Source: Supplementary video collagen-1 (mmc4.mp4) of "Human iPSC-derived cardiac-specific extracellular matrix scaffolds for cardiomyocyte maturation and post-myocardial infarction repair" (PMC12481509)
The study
The authors grow sheets of aligned fibroblasts (human iPSC-derived cardiac, adult primary cardiac, or dermal), remove the cells to leave extracellular matrix scaffolds, and culture human iPSC-derived cardiomyocytes (line DF19-9-11T.H) on them. They test how the matrix affects the cardiomyocytes' structure and function.

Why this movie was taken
It belongs to a set used to assess contractile function after 7 days of culture. This one is from the comparison group without a scaffold: cardiomyocytes on cover glass coated with collagen I. The number 1 is probably the replicate (there are also collagen-2 and -3), but the paper does not say so. Single panel, apparently transmitted light, with no fluorescent marker described. The authors analysed such videos by digital image correlation, which tracks displacement of small image regions to calculate strain. Frame interval and scale are not given for this file, and no clock or scale bar is visible. Overall brightness differs between the first and last frames; the paper does not explain this.

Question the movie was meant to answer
Do the cardiomyocytes on collagen-I-coated glass move, and if so where, how much, in what direction and with what rhythm?

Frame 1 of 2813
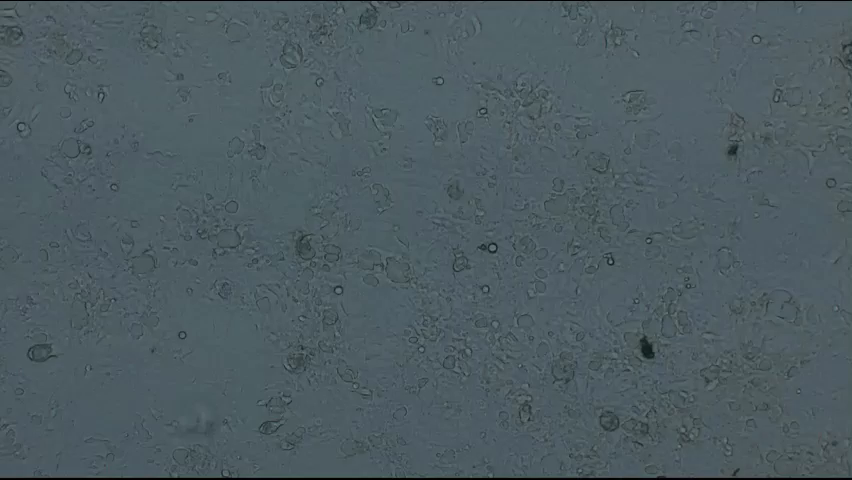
Human iPSC-derived cardiomyocytes, a week into culture on collagen-I-coated glass, form a patchy, disordered layer here, with clusters of irregular outlines separated by smoother areas that could be bare glass or very thin, spread cells. No shared long axis is evident, as might be expected on a coating without the aligned fibres of the scaffolds. Many rounded or vesicle-like bodies and a few dense clumps lie among them, probably loosely attached or dying cells, blebs and debris; without a viability marker, they cannot be told apart.

From other work, such cardiomyocytes are usually immature and fire spontaneously. Each action potential admits calcium through L-type channels, the sarcoplasmic reticulum releases more, and calcium binding to troponin lets myosin pull on actin until reuptake and extrusion allow relaxation. Gap junctions carry excitation between touching cells, while integrins anchor the contractile machinery to collagen. Rigid glass barely yields, so shortening of one region must stretch its neighbours or deform the cell body above its adhesions.

The movie tests whether these cells contract, and whether clusters beat together or separately. Patchy contact could leave them electrically isolated, but that is a guess: one still frame cannot distinguish resting from contracted cells, and sarcomeres are not resolved.

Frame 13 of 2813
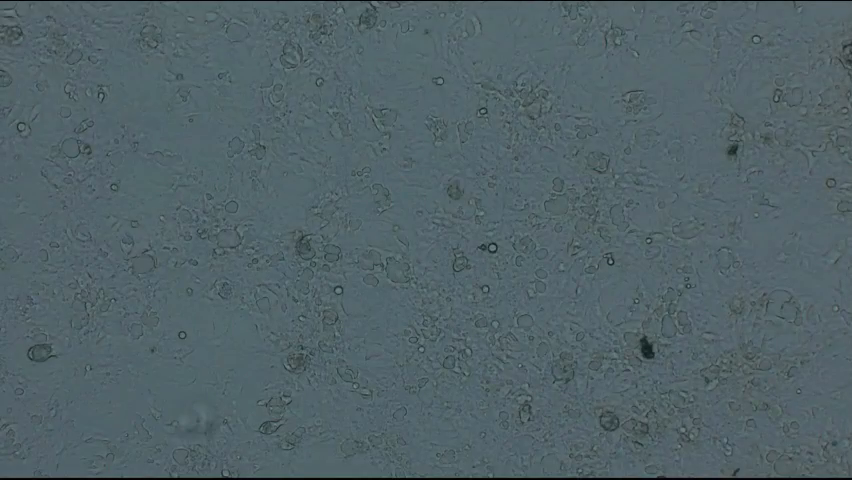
The cardiomyocytes show no resolvable contraction over these twelve frames. Cell outlines, clusters and the rounded bodies resting among them keep their positions and spacing, and no region shortens while its neighbours stretch. The slight change in brightness and crispness across the whole layer comes from the recording and should not be read as cells thickening or tensing.

This quiet stretch fits a layer resting between beats, with cytosolic calcium low and few myosin heads bound to actin. It says little about whether the cells can beat: the frame interval is unknown, and if this is ordinary video speed, twelve frames last about half a second. In other work, such cardiomyocytes often pause for a second or more between spontaneous beats. Silent cells, or shortening too small to see because adhesions to rigid glass hold the cells in place, would look the same here.

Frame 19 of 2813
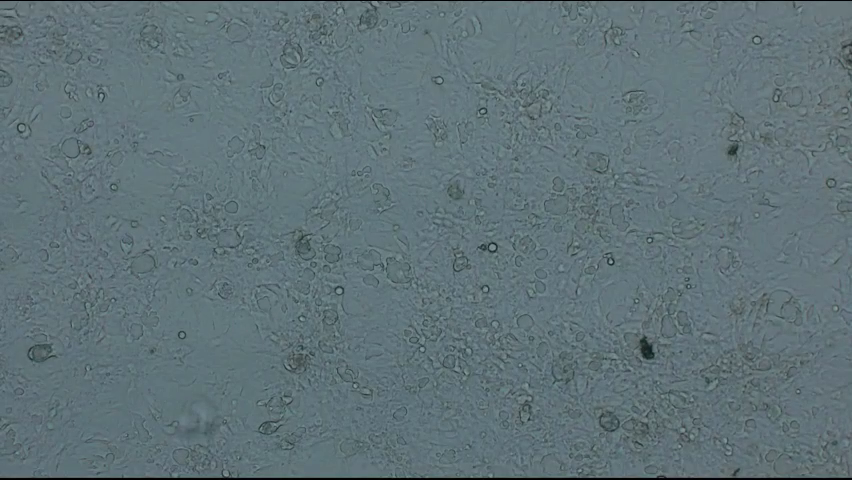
The cardiomyocytes are contracting: this is the first beat of the recording, and it begins a few frames before this one. Patches across the field shift together, so the small displacements of bodies resting on the layer are those of cells being pulled beneath them. A pair of lobed bodies at the edge of a cluster moves by about 3% of its own width, and the dark, tailed cell beside the smoother gap is drawn away from the gap toward the adjoining cluster. Neighbouring patches move in different directions, so this is shortening within the layer and not a shift of the dish. In other work, such beats need calcium entry through L-type channels and further release from the sarcoplasmic reticulum (PMC3069979); here only the motion is seen. The field-wide brightening is a recording change that does not produce it.

Parts of the gaps between clusters contain faint edges and thin, variously oriented processes, so some are probably covered by very flat, spread cells. Those could be cardiomyocytes or non-muscle cells from the differentiation. Since patches on both sides of the gaps move in the same beat, the electrical isolation guessed at the start looks less likely.

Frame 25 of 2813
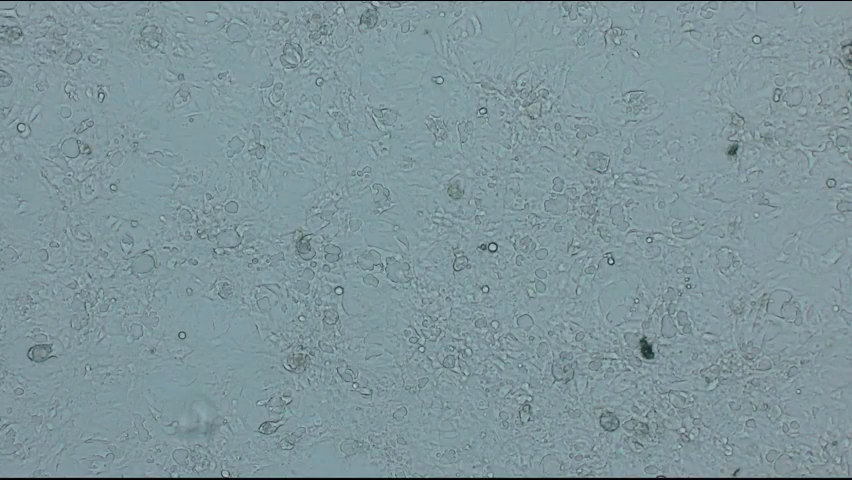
The cardiomyocytes are still in their first beat, past its peak but not yet relaxed. Much of the layer remains displaced from its resting position, by slightly less than a few frames ago, which fits calcium starting to be pumped back into the sarcoplasmic reticulum or out of the cell while many crossbridges still hold force. The brightening across the whole field is a recording change and not part of the beat.

Some settled bodies have reversed direction: a small bright body in a smoother area near the fanned aggregate is first pulled one way and is now carried past its resting place the other way. Cells on its two sides therefore probably do not develop and lose force at exactly the same moments, although elastic recoil could contribute. The faint curved edges and fine processes crossing one of the smoother gaps persist, which strengthens the view that very thin, spread cells cover part of it; whether these cells are muscle cannot be seen.

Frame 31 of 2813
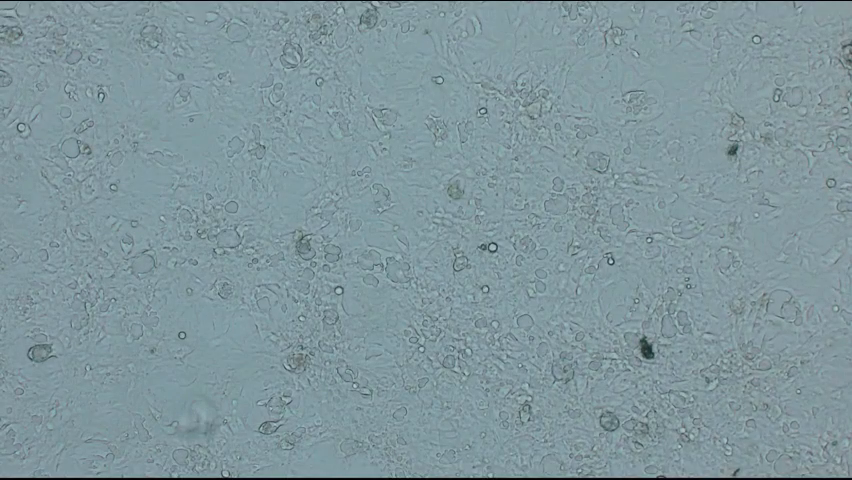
The cardiomyocytes are relaxing from their first beat. The displaced patches are returning toward their resting positions but have not all arrived, so relaxation is clearly slower than the contraction, which developed within about five frames. That asymmetry is expected of heart muscle, where calcium release is fast and its removal by the sarcoplasmic reticulum pump and membrane exchangers takes longer; calcium is not measured here.

The rounded bodies and the dark, tailed cell beside the smoother gap travel with the layer and come back with it. They are therefore settled on or attached to cells that move, rather than drifting freely, and they serve as passive markers of the shortening beneath them.

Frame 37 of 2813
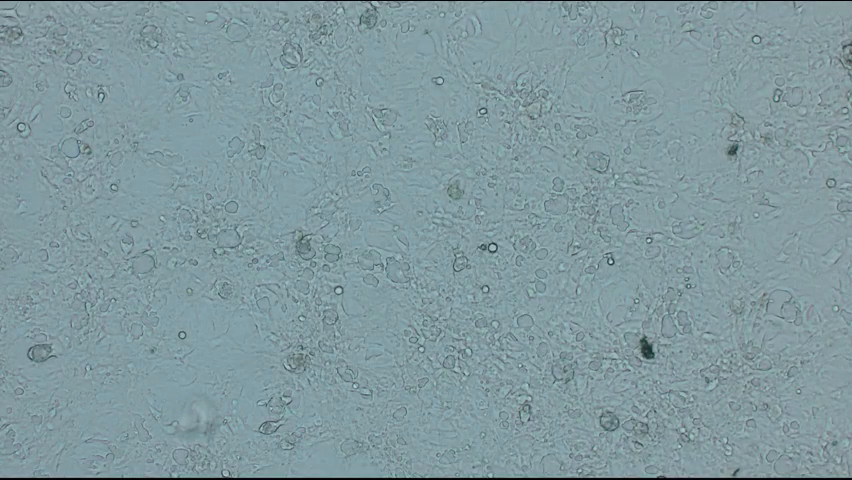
The cardiomyocytes have almost completed relaxation from their first beat. The cluster beside the smoother gap, the granular rounded cell at its edge and the dark, tailed cell are back near their resting shapes and spacing, so the contraction leaves no lasting shortening. The whole movement, from first pull to near rest, took roughly 20 to 25 frames, or a little under a second if this is ordinary video speed.

The granular rounded cell hardly moved during the beat, whereas bodies on the denser clusters moved two to three times as far. It probably sits on a flat cell that generates little force, or on one held firmly by its own adhesions. The thin curved processes crossing the gap also return to their earlier course, as elastic, attached cells should. The layer is entering diastole, with cytosolic calcium probably low and few crossbridges cycling.

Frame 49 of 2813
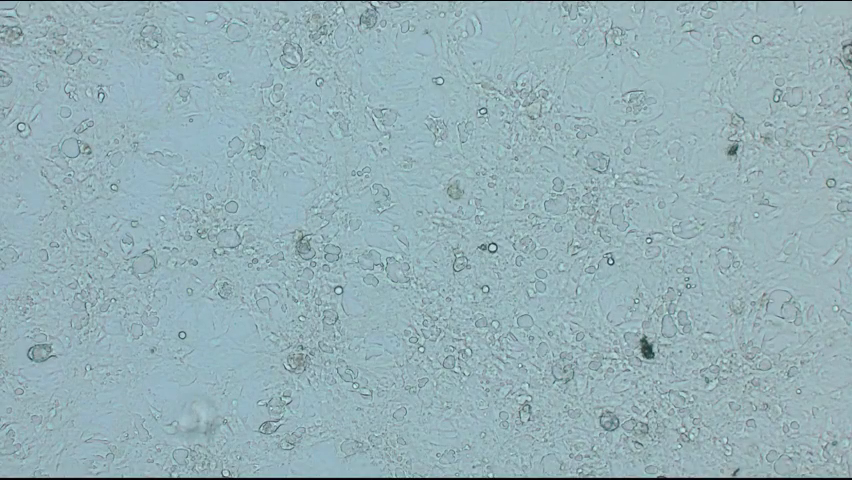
The cardiomyocytes are in diastole after their first beat. Clusters on either side of the smoother gap keep the same separation throughout this interval, and the granular rounded cell and large smooth body at their margins are neither pulled inward nor pushed apart. The strong field-wide brightening changes contrast without displacing cells, so it is not another contraction.

The layer returns to one resting geometry and holds it, which fits low cytosolic calcium and disengaged crossbridges, with elastic structures and adhesions to the collagen setting the resting shape. With one beat seen, the pause can be called a rest between beats only if another follows; a rhythm cannot yet be read.

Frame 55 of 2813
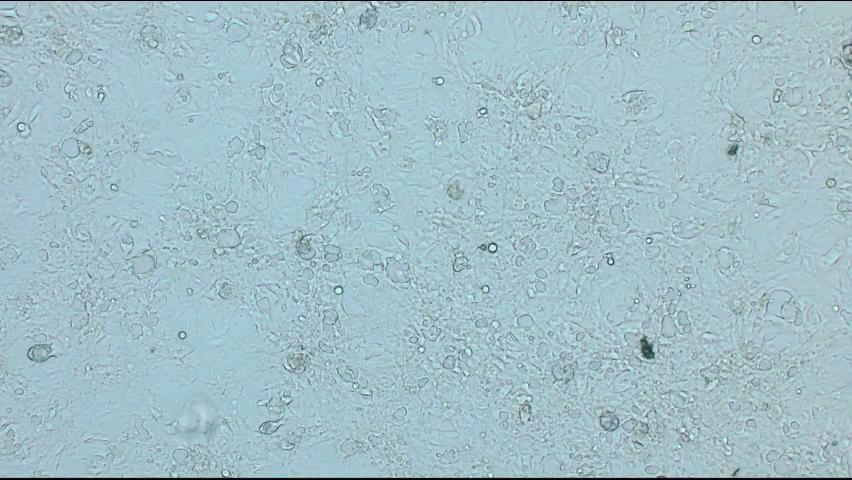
The cardiomyocytes remain at rest. The lobed, flat-looking bodies, the granular rounded cell and the small spiky cells scattered between clusters keep their shapes and mutual distances, and the field-wide brightening again moves nothing.

These landmarks sit on or beside separate patches of the layer, so their shared stillness says something about coupling. Patches across the field moved in the same beat earlier and all are now quiet together. If each were driven by its own pacemaker, some would probably be caught shortening while others rested. A connected layer excited through gap junctions explains this best, probably with thin spread cells bridging some of the gaps, although one beat is little evidence and no junctions are visible.

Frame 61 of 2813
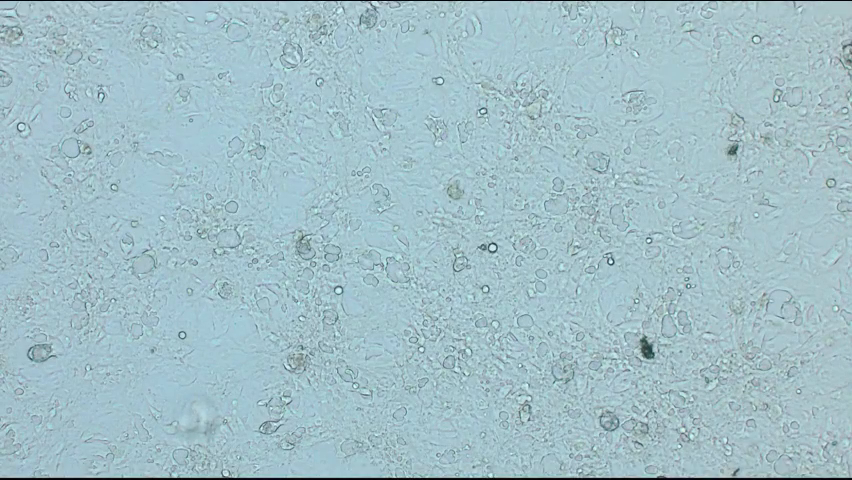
The cardiomyocytes are still at rest, and the pause after the first beat continues. The small cluster with granular debris beside a large smooth body, and the angular cells across the smoother gap from it, keep their outlines and spacing at both the intermediate and later moments. Brightness barely changes over this interval, so the stillness is easy to trust.

The layer has now rested for about as long as its first beat lasted. Between beats, the pacemaker currents of such immature cells are probably drifting the membrane slowly back toward threshold, which produces no motion until the next action potential; voltage is not recorded here.

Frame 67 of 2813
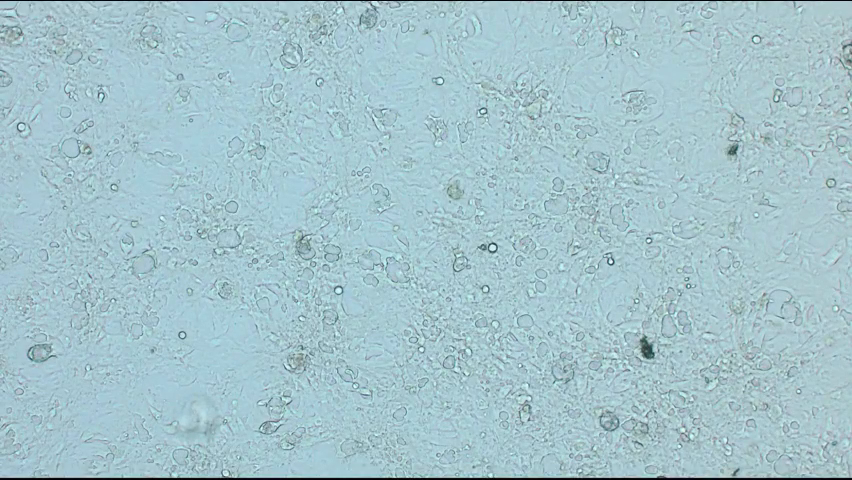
The cardiomyocytes are still at rest near the end of this interval. The large smooth bodies, the thin processes hugging their rims and the lobed flat body beside the smoother gap keep their outlines and spacing. The slight brightening is shared by the whole field and displaces nothing.

The processes pressed against the smooth bodies neither tighten around them nor pull away, so no changing force is evident at these contacts. The quiet phase has now lasted about 30 frames, roughly a second at ordinary video speed, somewhat longer than the first contraction and relaxation together. A rest of this length leaves time for calcium to be cleared and stores refilled before another beat, though neither is measured.

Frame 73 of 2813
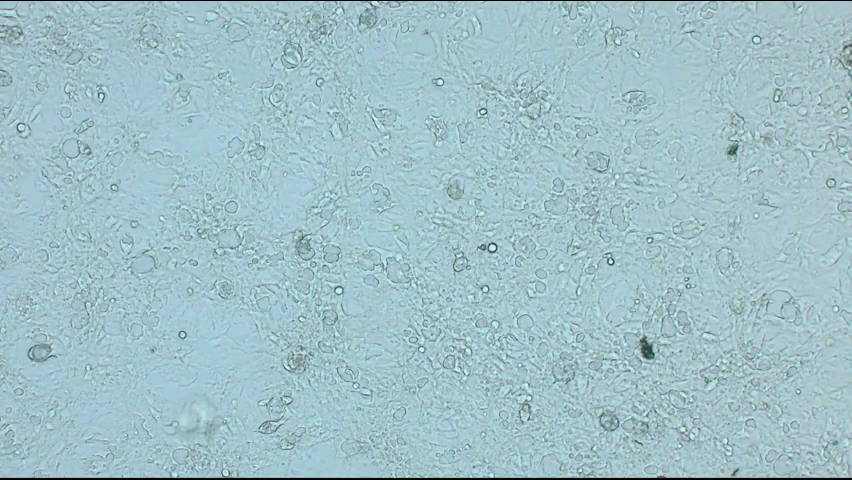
The cardiomyocytes contract again: a second beat has begun, about 55 frames after the first, or a little under two seconds at 30 frames per second. The same patches move as before and by about the same amount. The small bright body near the fanned aggregate is thrown about a tenth of its own width, and the pair of lobed bodies shifts again with its cluster.

The dense clusters draw together while parts of the smoother areas between them are stretched, the exchange expected on rigid glass, where one region can shorten only by extending its neighbours. The angular cells with pointed processes are probably gripping the collagen through integrins, which keeps the displacement small. A repeat with the same spatial pattern points to regular firing of a coupled layer, and gives a first estimate of its rhythm.

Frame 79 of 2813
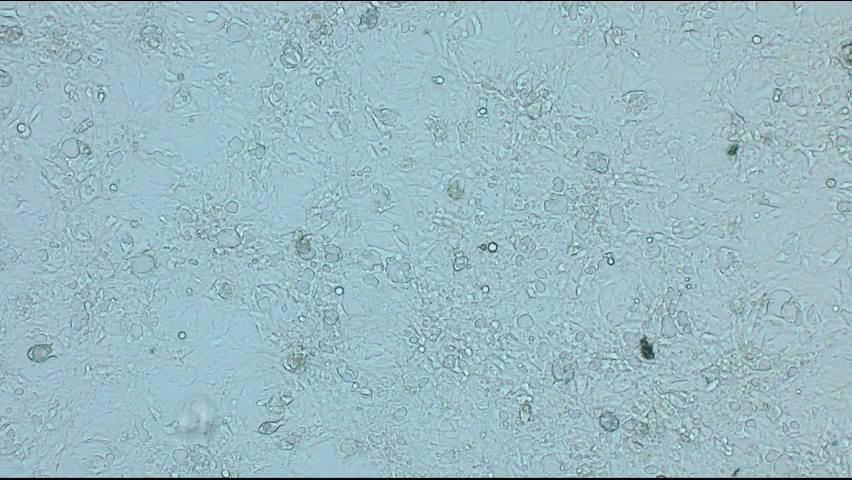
The cardiomyocytes are partway through relaxation from their second beat, still displaced from rest. The dense aggregate with processes fanning out from it had been a centre of shortening: at the start of the beat, cells around it were drawn inward from several sides. Its processes therefore behave as mechanical links between the aggregate and its surroundings, anchored to the collagen farther out.

The motion is again not a simple pull and release. In part of the layer, patches that moved one way at the start of the beat now lie displaced toward the opposite side of their resting position, as in the first beat. Neighbouring groups of cells probably reach peak force at slightly different moments or relax at different rates, so the tissue between them is tugged first by one and then by the other.

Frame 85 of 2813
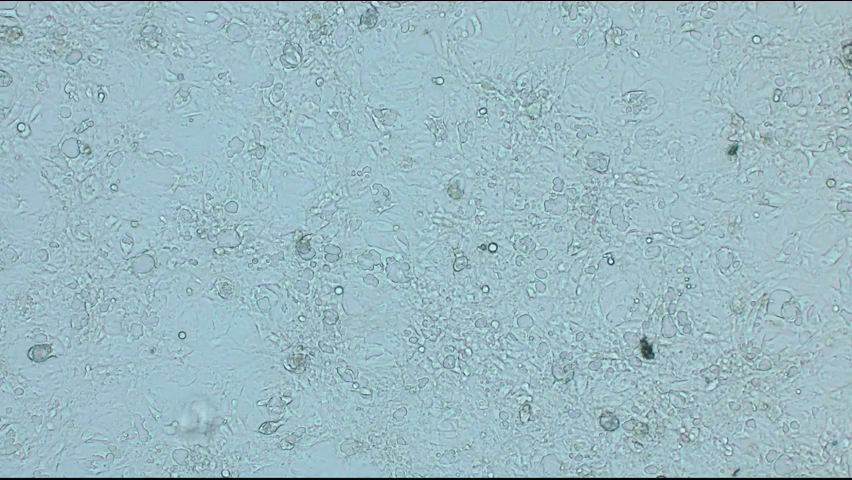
The cardiomyocytes are finishing relaxation from the second beat. On both sides of the broad smooth area, the layer has moved most of the way back toward its resting position, and the large smooth bodies and the granular rounded cell in its flat surround shifted only slightly even during the beat. The slight loss of edge contrast affects the whole field and is separate from this motion.

The return repeats the slow course of the first beat, taking some 15 to 20 frames against five or fewer for the pull. Calcium removal and crossbridge detachment would set that pace, helped by the elastic recoil of stretched neighbours. The elongated, scalloped outline in a smoother gap is probably the margin of a very flat cell; fine detail in the gaps is tugged a little with each beat, so at least some of these cells are mechanically joined to the contracting clusters.

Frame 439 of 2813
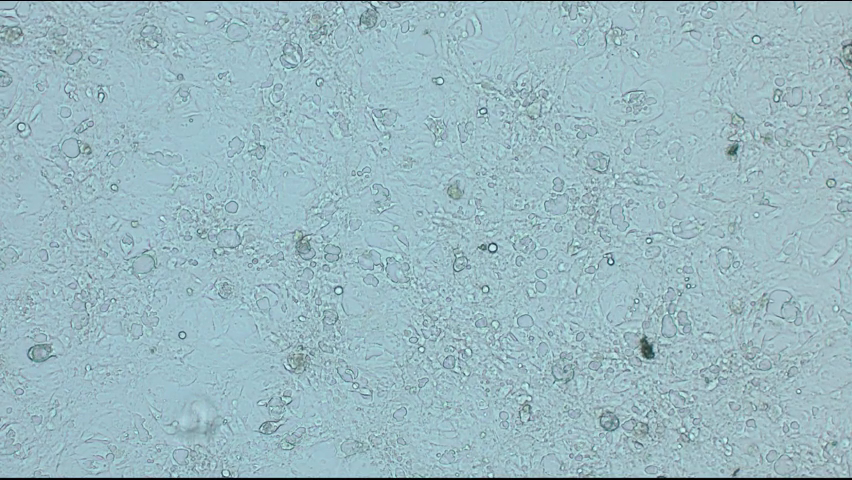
The cardiomyocytes beat steadily through this longer interval, contracting six more times, about 54 frames apart on average, and end it at rest shortly before another beat is due. Each contraction develops within about five frames, relaxes over roughly 20 and is followed by about 30 frames of rest. At 25 to 30 frames per second that would be one beat every 1.8 to 2.2 seconds.

The intervals vary by several frames from beat to beat, which fits an intrinsic pacemaker in the layer better than fixed external pacing. Between beats the large smooth body with processes hugging its rim, the lobed flat bodies and the dark, tailed cell return to the same shapes and spacing, so there is no lasting change in resting tension and no resolvable migration or detachment. In other work on the same iPSC line, spontaneous beats on fibroblast-derived matrix came about every 3.3 seconds (PMC10669368), a similar order.

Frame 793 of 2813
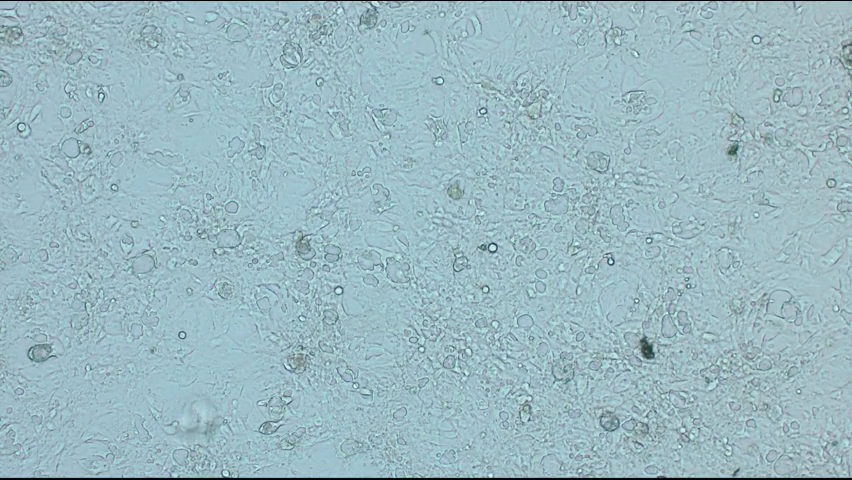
The cardiomyocytes contract seven more times in this interval, still about 54 frames apart, and rest again at its end. The displacement is similar from beat to beat, so neither the strength nor the pace of contraction is visibly running down. The granular clump beside the lobed flat bodies and the second granular clump further down shift with every beat and settle back each time.

Nearly all moving patches take part in nearly every beat, and none was found contracting on its own between them. Independent pacemakers in separate clusters would drift out of step over this many beats, so the clusters are most probably electrically coupled, with gap junctions and thin bridging cells the likely route. In other work, such cells express connexin-43 on flat surfaces too (PMC4437999); here no junction is labelled.

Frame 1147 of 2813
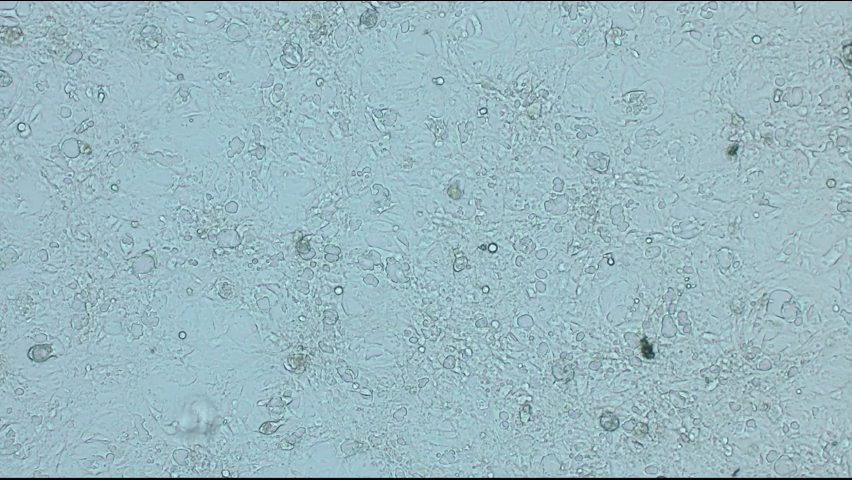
The cardiomyocytes contract six times in this interval, a little more slowly, with about 57 frames between beats on average and one gap of about 65. The interval ends with the layer at rest, in its usual configuration. The pace therefore wanders slightly, as expected of spontaneous firing, where small changes in pacemaker currents or calcium cycling alter the time to threshold.

The dense granular clump and the paired smooth bodies beside it are carried back and forth with each beat, and the spread cells between them recover their resting positions. No lasting change in tension appears. The absence of migration says little about the cells' motility: if this is ordinary video speed, under a minute has passed, and spread cells usually crawl too slowly to show displacement in that time.

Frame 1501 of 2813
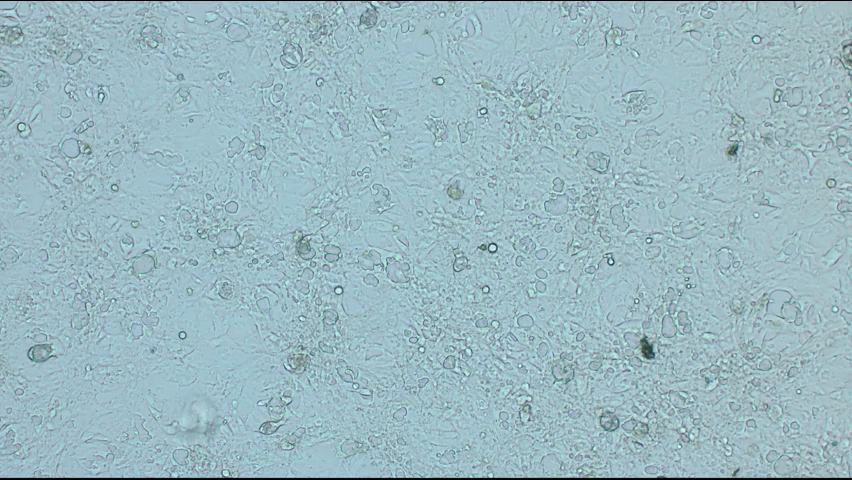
The cardiomyocytes contract six more times, about 56 frames apart, and rest at the end of the interval just before another beat is due. The first of these beats follows the longest pause of the recording so far, about 70 frames, after which the earlier pace returns. One late beat with no drop in displacement is more like a momentary delay in pacemaking than a failing contraction.

Each beat pulls the same patches along nearly the same paths, with no axis shared across the field. The pattern of force is therefore fixed by how the cells are arranged and anchored and is not redrawn at each beat. The disordered layer turns myosin's shortening into many small local pulls in different directions, with the large smooth body and its granular cluster moving less than the denser clusters do.

